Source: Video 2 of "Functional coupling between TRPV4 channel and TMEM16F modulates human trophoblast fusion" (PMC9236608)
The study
The authors work with human placental trophoblasts, including BeWo cells (a human choriocarcinoma trophoblast line). They ask whether the calcium-permeable channel TRPV4 has anything to do with the activity of TMEM16F, a calcium-activated lipid scramblase that can move phosphatidylserine (PS) to the outer face of the plasma membrane, and with cell fusion.

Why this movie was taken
It is the knockout counterpart of a wild-type movie (Video 1). The BeWo cells here lack TMEM16F (CRISPR knockout) and are given 20 nM GSK101, a TRPV4 agonist. Green is Calbryte 520, a calcium dye, brighter when cytosolic calcium rises. Red is fluorescently tagged Annexin V (AnV-CF594) in the bath, which binds PS exposed on the cell surface. Single panel with both colours overlaid, confocal microscope; the methods give one image every 5 s. The printed clock runs from 00:00:00 to 00:10:00 (10 min). The moment the agonist is added is not marked. Scale bar 20 µm.

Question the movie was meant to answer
In cells without TMEM16F, what do the calcium signal, the Annexin V signal and the cell's shape do over time with the TRPV4 agonist?

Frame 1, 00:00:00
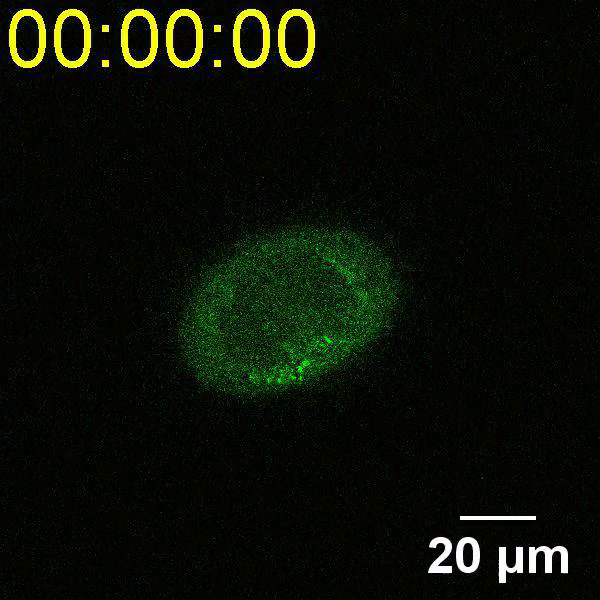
A single BeWo trophoblast is at or near rest, with low cytosolic calcium and no detectable phosphatidylserine (PS) on its surface. Calbryte 520 is dim throughout the cell, and Annexin V marks no part of its edge.

In a resting cell, pumps hold cytosolic calcium near 100 nM, about ten-thousandfold below the bath, while flippases keep PS on the inner leaflet. TRPV4 is a gate in that barrier: GSK101 opens it and calcium runs down its gradient into the cytosol. In wild-type trophoblasts, such a rise could activate TMEM16F, which lets lipids move between leaflets and so exposes PS, a surface change linked to trophoblast fusion. This cell has no TMEM16F, so the experiment separates the two steps: calcium entry should still be possible, and any Annexin V binding would need another scramblase or a damaged membrane.

The cell is a smooth oval roughly 55 to 60 µm long, without blebs. The dimmer interior is probably a large nucleus, ringed by brighter cytoplasm. The bright puncta clustered along one side of it are probably dye trapped in organelles, or calcium-rich compartments, rather than local calcium entry; one frame cannot decide. Whether the agonist is already present is also unknown.

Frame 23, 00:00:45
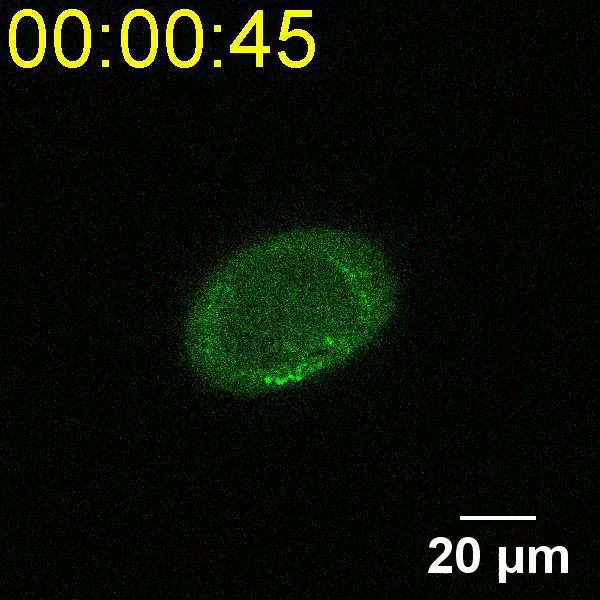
The cell rests for most of these 45 s, and then its calcium begins to rise at the end. Calbryte 520 is flat until about 35 s, edges up at 40 s and is roughly 15% brighter at 45 s, with the nuclear region gaining at least as much as the cytoplasm. Calcium passes readily through nuclear pores, so a real rise would lift both together. A slight focus shift does sharpen the cell edge at about 35 s, but the dye hardly changes then, so it is unlikely to explain the later gain. Whether TRPV4 opening or release from internal stores starts the rise cannot be told from the dye.

The bright puncta stay along the same side of the nucleus throughout, gathering into fewer, brighter spots when the focus shifts. Local calcium release events typically last well under a second to a few seconds, so this persistence supports the earlier reading of dye in organelles, probably seen in a slightly different plane.

Annexin V still marks no part of the surface, and the membrane forms no blebs. The plasma membrane therefore appears intact, with PS still kept inside, as expected before any strong calcium load.

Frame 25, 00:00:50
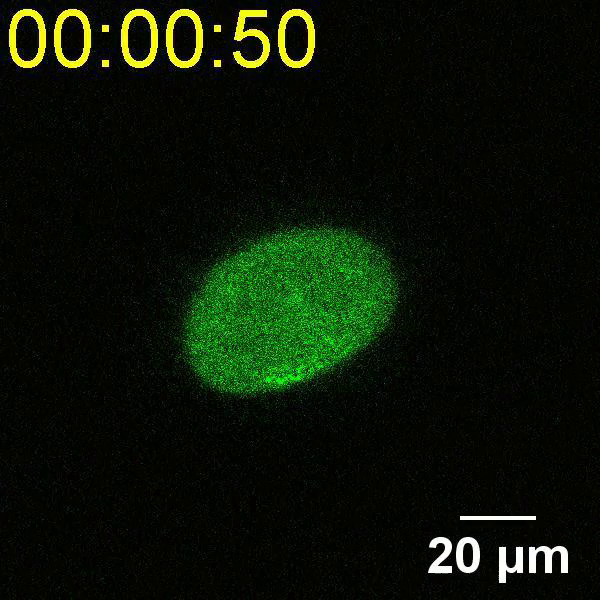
Calcium now floods the cell: within a single 5 s interval Calbryte 520 brightens by about two thirds, speeding up the rise that had begun by 45 s. The outline and the cluster of puncta stay in place, so a focus shift cannot explain a change this large.

The likeliest cause is GSK101 opening TRPV4. In the wild-type movie with the same agonist dose, calcium also surges at about 01:00, although the unmarked addition time still leaves spontaneous release from internal stores possible. Store release could also amplify the entry. The nuclear region, dimmer until now, nearly matches the cytoplasm, as expected if calcium passes through nuclear pores. No wavefront is caught, because calcium can spread across much of a cell this size within seconds.

The cell can therefore raise its calcium without TMEM16F. Annexin V still marks no surface and no blebs form, but a few seconds of high calcium are too short to test whether PS stays inside.

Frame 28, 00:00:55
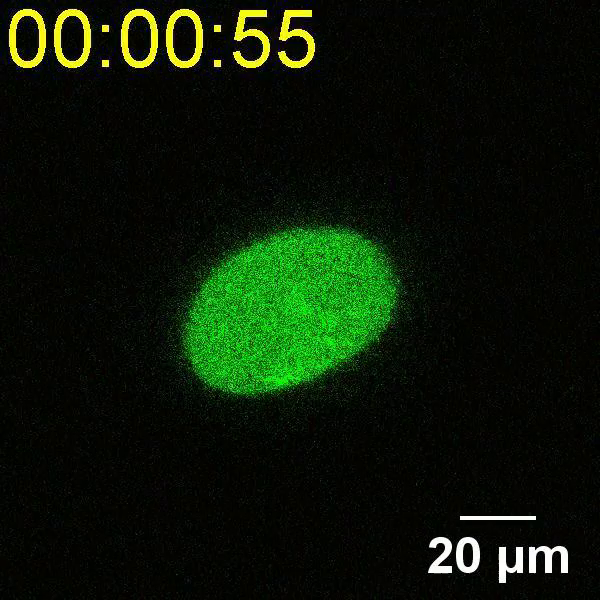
Calcium is still climbing: Calbryte 520 brightens again by as much as in the previous 5 s, so entry, release or both still outpace the pumps that clear calcium from the cytosol (PMCA at the plasma membrane, SERCA into the ER). A rise spread over at least two frames fits TRPV4 channels held open by agonist, probably with store release added, but a slow store-driven transient could look the same at this stage.

The whole cell brightens together, and the nuclear region is now about as bright as the cytoplasm, with its centre perhaps slightly brighter, so calcium has spread throughout. The puncta barely stand out any more. This fits dye held in compartments that do not share the cytosolic rise; few pixels are near their ceiling yet, so the rising cytosol, rather than clipping, is probably what hides them.

Annexin V still marks no surface, and the outline stays smooth and unswollen. About 10 s into the rise, that remains too early to judge PS exposure.

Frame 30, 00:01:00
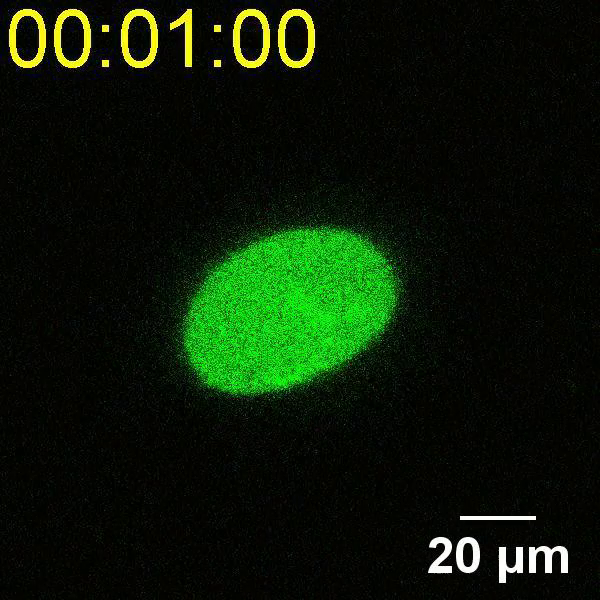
Calcium is still rising about 15 s after the surge began, but more slowly. Calbryte 520 brightens again across the whole cell, so entry plus any store release continues to outrun PMCA and SERCA. The step is about half the previous one, and only a few percent of pixels have reached their ceiling, so clipping explains little of the slowing. Clearance may be starting to catch up, TRPV4 may be passing less current, or the dye itself may be nearing full binding, which would flatten the signal even if calcium kept climbing.

The centre remains slightly brighter than the rim, probably because the nucleus is free of dye-excluding organelles or the cell is thickest there. It need not mean that calcium is higher inside. One patch at the lower margin still stands out where puncta lay earlier, so they are masked rather than lost.

Annexin V marks no surface, and the outline is unchanged, without blebs or swelling. The membrane is withstanding this calcium load so far, but even with a scramblase present, PS exposure and Annexin V binding could lag well behind calcium.

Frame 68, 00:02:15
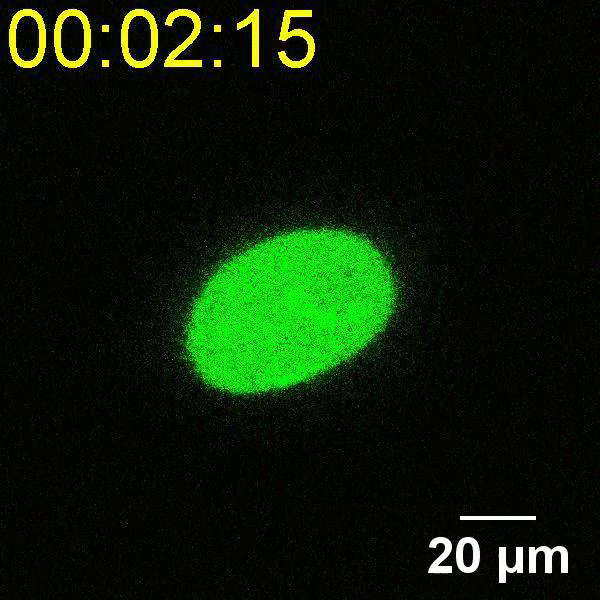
The cell now holds its calcium high instead of clearing it. Calbryte 520 creeps up a few percent more until about 01:45, then stays at that level through 02:15, roughly 85 s after the surge began. Influx has probably come into rough balance with PMCA and SERCA, although nearly a tenth of the pixels are clipped and could hide a slow rise.

This persistence favours continued entry, as expected with agonist-held TRPV4. A single burst of store release would usually be pumped away within tens of seconds, while store-operated entry could also help to sustain the signal. In HeLa cells made to express TRPV4, the same agonist likewise raised calcium to a maximum within 2 minutes and held it for over 30 (PMC3038856). The whole cell, nuclear region included, shares the plateau, with no oscillation visible at this sampling.

Annexin V still marks no surface, and the outline shows no blebs or swelling. In the wild-type movie, blebs form within about 20 s of the calcium surge and Annexin V outlines the surface within about a minute. This cell has passed both intervals without either response, as expected if TMEM16F is needed, although scrambling in other cells can be slower.

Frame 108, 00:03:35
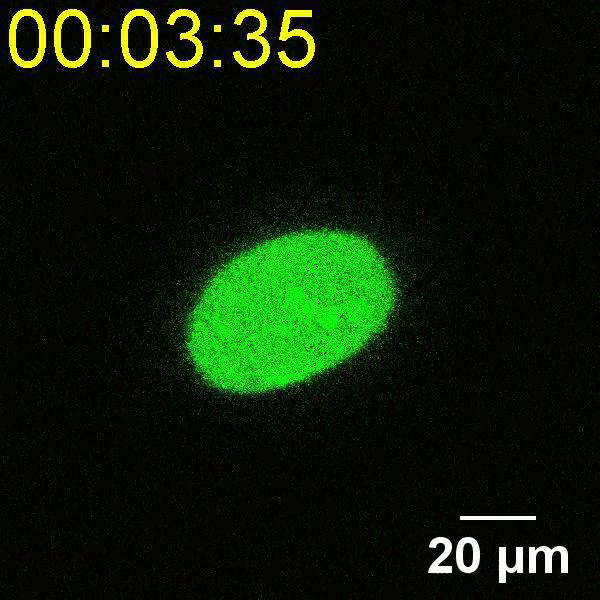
The cell keeps its calcium high for another 80 s, now about 165 s after the surge began. Calbryte 520 is about 4% below its plateau by 03:35, a slow loss that starts soon after 02:15. It could reflect partial TRPV4 desensitisation, which this agonist causes within minutes in HeLa cells expressing TRPV4 (PMC3038856), or stronger extrusion by calcium-activated PMCA, but bleaching or slow dye leakage would look the same. With no return toward rest, continued entry remains the most likely support for the signal, though impaired clearance could contribute.

Brighter patches near the cell centre stand out a little more as the surrounding signal becomes less saturated. They may be nucleoli or dye-rich organelles, and need not be sites of higher calcium.

Annexin V still marks no part of the surface, and the outline stays smooth without blebs. The cell does look slightly smaller in this plane, by about 5% since 01:30, drawing in mostly at one end. Mild water loss or contraction could do this, but so could a small focus change. Nearly three minutes of raised calcium has not detectably exposed PS, whereas the wild-type cells are clearly Annexin V positive this long after their surge. This strengthens the case that calcium alone is insufficient here without TMEM16F.

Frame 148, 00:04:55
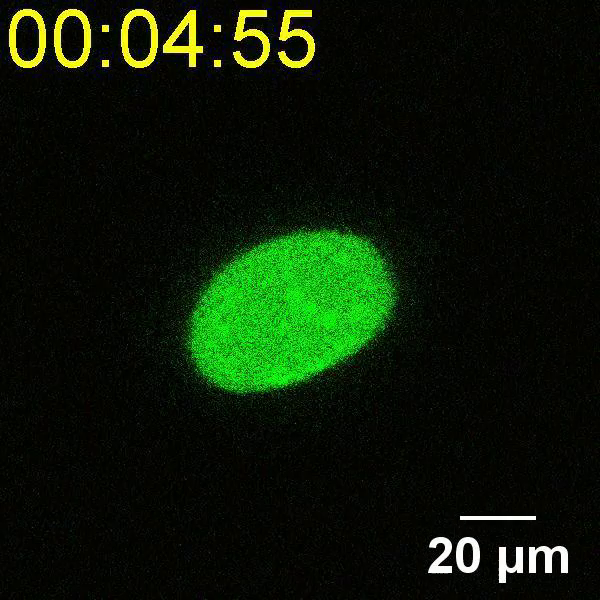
The cell's calcium signal now appears to be easing down slowly, but remains far above rest about four minutes after the surge began. Calbryte 520 dims gradually across the whole cell, to about a tenth below its plateau, making the slight loss suspected at 03:35 more convincing. TRPV4 desensitisation or stronger PMCA extrusion could lower calcium this way, but bleaching or slow dye leakage would also give an even, gradual decline. Either way, the cell has not cleared its load, so some entry probably continues.

Several bright patches near the centre stand out more clearly as the surrounding signal falls, and hold roughly the same positions for 80 s. This favours dye-binding nucleoli or other fixed structures over brief local calcium release.

Annexin V still marks no part of the surface, and the outline stays smooth, without blebs or swelling. One end has drawn in by about 1.5 µm since 01:30 while the central patches stay put, so the edge is retreating slightly rather than the whole cell shifting. Dye loss is gradual, without the sudden drop expected from membrane rupture. The membrane thus remains intact without detectable PS exposure, extending the separation between calcium entry and scrambling in this TMEM16F-deficient cell.

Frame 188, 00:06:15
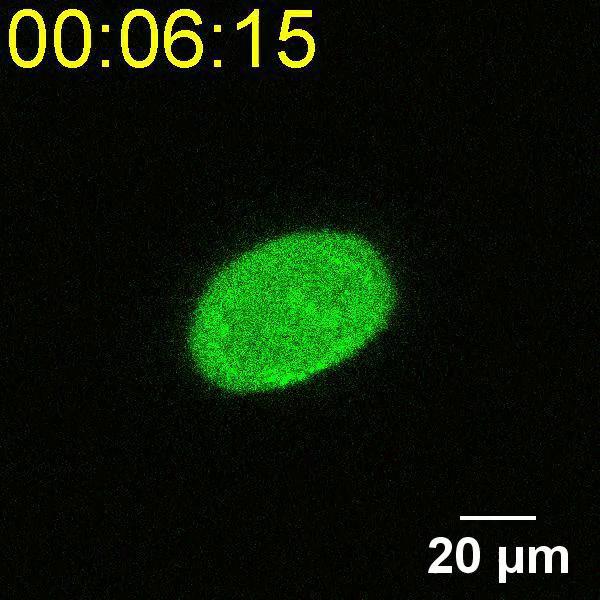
The cell's calcium signal keeps falling gradually but is still well above rest, about five and a half minutes after the surge began. Calbryte 520 dims most clearly in the broad central region, so the peripheral cytoplasm and patches along the lower margin are again the brighter parts, partly restoring the resting pattern. Even bleaching or dye leakage should not by itself reverse the earlier centre-bright pattern, so some real fall in calcium is likely: free calcium drops in the nucleus and cytosol, while dye held in organelles stays bright. Relief from saturation or a slight focus change could contribute. TRPV4 desensitisation and PMCA extrusion remain the likely causes, with residual entry probably slowing recovery.

Annexin V still marks no surface, and the outline stays smooth, without blebs or swelling. A small particle appears briefly outside the cell, but it is not seen leaving the membrane and carries no evident Annexin V, so it does not show vesicle shedding. Prolonged calcium elevation still produces no detectable PS exposure here.

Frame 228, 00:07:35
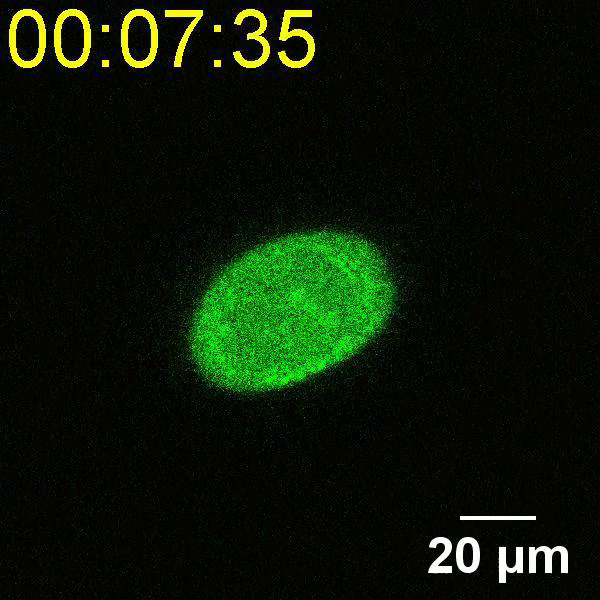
The cell's calcium keeps drifting down at first, then nearly levels off from about 07:10, still well above rest about 6 min 45 s after the surge began. Calbryte 520 loses about 8% over these 80 s, almost all in the first minute. The oval boundary of the nucleus now stands out against brighter surrounding cytoplasm. The resting pattern's further return supports a real fall in calcium. The slowing also argues against steady bleaching or dye leakage as the main cause, since neither should stop, though either may contribute. TRPV4 desensitisation and PMCA extrusion remain likely causes, and incomplete recovery suggests that some entry persists.

The central patches lie inside this boundary and hold their places, making nucleoli more likely than cytoplasmic organelles or calcium-release sites.

Annexin V still marks no part of the cell surface, and the outline stays smooth, without blebs. The cross-section is now close to a tenth smaller than at 01:30, a loss too gradual and too dependent on focal plane to call active shrinkage. A speck without any distinct Annexin V signal drifts farther from the cell and is last seen at 06:55; without a visible origin, it is probably floating debris rather than evidence of shedding. Nearly seven minutes of raised calcium has therefore not detectably exposed PS on this TMEM16F-deficient cell.

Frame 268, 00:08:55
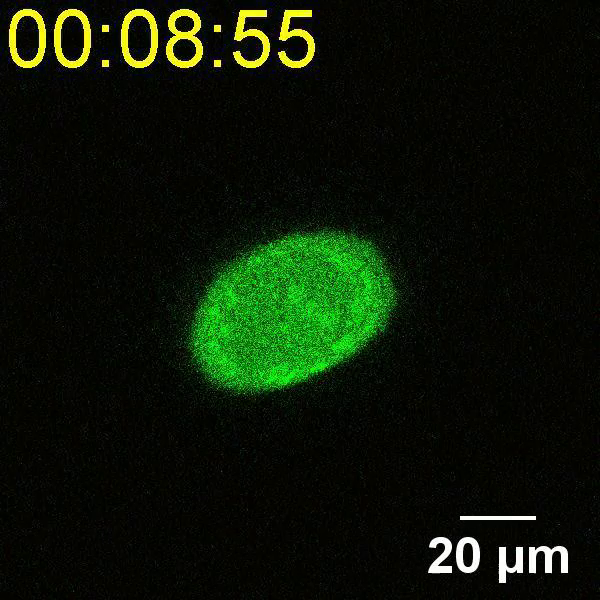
The cell has settled into a steady, still-raised calcium state about eight minutes after the surge. Calbryte 520 falls by no more than about 1% over these 80 s. That steadiness limits how fast bleaching or dye leakage can be acting, so the earlier, faster decline was probably mostly a real fall in calcium. The nuclear region looks only slightly dimmer against the cytoplasm around it, a difference that focus could explain. Residual entry, perhaps through partly desensitised TRPV4, now probably balances extrusion by PMCA and uptake by SERCA. In HeLa cells expressing TRPV4, however, late calcium under this agonist depended less on entry than the early rise did, and slowed extrusion or store release was proposed (PMC3038856). Because the dye is not calibrated, the remaining calcium concentration is unknown. The central patches keep their places within the nucleus, still fitting nucleoli.

Annexin V marks no part of the surface, and the outline stays smooth, without blebs or swelling and with little further drawing in. About eight minutes of raised calcium makes a merely delayed PS response less likely, though calcium was highest in the first few minutes. Annexin V does report PS in the matched wild-type movie, where it stains the whole outline by this time, so the probe works in that assay. Attributing its absence to TMEM16F loss still depends on more than one knockout cell.

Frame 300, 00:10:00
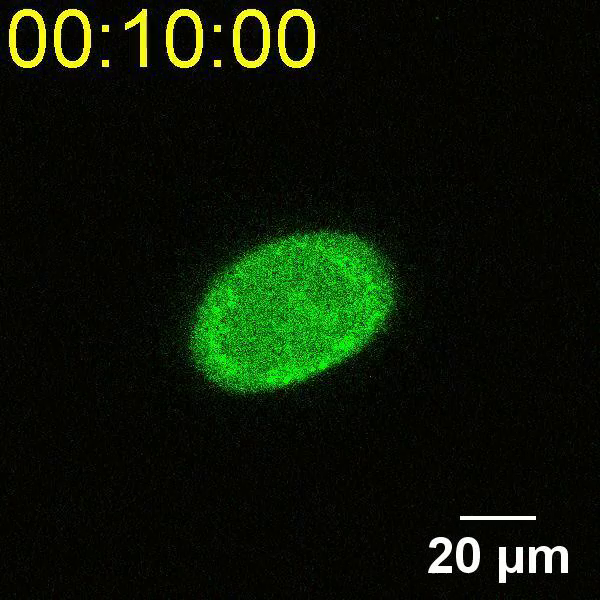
The cell ends the recording in the same steady state, its calcium still above the starting level about nine minutes after the surge. Calbryte 520 changes by about 1% over these 65 s and remains roughly two and a half times its resting brightness, so calcium sources and pumping probably remain close to balance. Bright streaks and patches just outside the nuclear boundary vary from frame to frame without spreading. They are more likely dye-rich organelles shifting or crossing the focal plane than new calcium release.

Annexin V never marks the surface, and the outline stays smooth, without blebs or swelling. Since 01:30 one end has drawn in by about 2 µm and the cross-section has lost nearly a tenth, a mild change that focus drift could partly explain. Over ten minutes this cell raised and held its calcium without TMEM16F, yet showed no detectable PS exposure and no blebbing. Calcium entry thus appears to survive the loss of the scramblase. The wild-type movie, with the same agonist dose, shows both blebs and strong Annexin V binding, which fits TMEM16F acting downstream of calcium to expose PS. That comparison is between very few cells, and linking the entry to TRPV4 needs a channel blocker or TRPV4 loss.

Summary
In this BeWo trophoblast, calcium rises and stays high without detectable PS exposure. At rest, pumps keep cytosolic calcium low and flippases hold PS on the inner leaflet. An open TRPV4 channel would let calcium in, and a calcium-activated scramblase such as TMEM16F could then expose PS. This cell lacks TMEM16F.

Calbryte 520 stays at its resting level until about 00:40, begins to rise by 00:45, surges through cytoplasm and nucleus from 00:50, and peaks at about 01:45. It declines slowly from about 02:20, loses roughly a quarter of its peak, and levels off from about 07:10, still about two and a half times its starting brightness at 10:00. Entry, probably through TRPV4, opposed by PMCA and SERCA would explain this course. Store release, store-operated entry and slowed extrusion could contribute. Because the signal stops falling, steady bleaching or dye leakage can account for only a small part of the decline.

Annexin V never detectably marks the surface. The membrane forms no blebs and shows no sign of rupture during about nine minutes of raised calcium.

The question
Calcium rises strongly and stays raised, Annexin V binding is not detected, and the cell remains a smooth oval. The movie answers the descriptive question clearly for this one cell: compare 00:00 with 00:55 and 03:35 for calcium, and all frames through 10:00 for Annexin V and shape. The cross-section falls by nearly a tenth after 01:30, mostly as one end draws in, so "no shape change" is safe only for blebbing and swelling.

With the wild-type movie beside it, the causal case is stronger but still partial. There, with the same agonist dose, calcium surges at about the same time, blebs form within about 20 s, and Annexin V outlines the cells within about a minute and keeps building to 10:00. Annexin V can therefore report PS in this assay, and the knockout cell had ample time to respond. The unmarked agonist addition leaves the TRPV4 link unproven, and the wild-type calcium signal is brighter and fully clipped on screen, so equal calcium loads are not shown. Assigning the missing response to TMEM16F loss needs more knockout cells and TMEM16F re-expression.

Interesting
1. The calcium signal decays over minutes and then levels off without returning to rest. TRPV4 may desensitise only partly, or clearance may be slow (high confidence in the decay and levelling, low in their cause). In HeLa cells expressing TRPV4, GSK101 gave partial desensitisation and a sustained rise that depended less on entry with time (PMC3038856). Removing bath calcium or adding a TRPV4 blocker during the late phase, using a ratiometric dye, would test this.

2. The nuclear region is about 20% dimmer than the cytoplasm at rest, as bright or slightly brighter at the peak, and a few percent dimmer again by the end, while bright patches remain around it at 10:00. Perinuclear organelles may have taken up calcium, or dye contrast may simply be returning as cytosolic calcium falls (low confidence). Sensors targeted to nucleus, ER and mitochondria would distinguish these.

3. One end of the cell draws in by about 2 µm between 01:30 and 10:00, while the central patches stay put. Calcium-activated potassium and chloride channels could drive mild water loss, or actomyosin could contract; focus drift is also possible, and screen clipping accounts for only a small part (moderate confidence in the change, low in its cause). Z-stacks with a membrane dye, plus channel or myosin inhibitors, would test it.

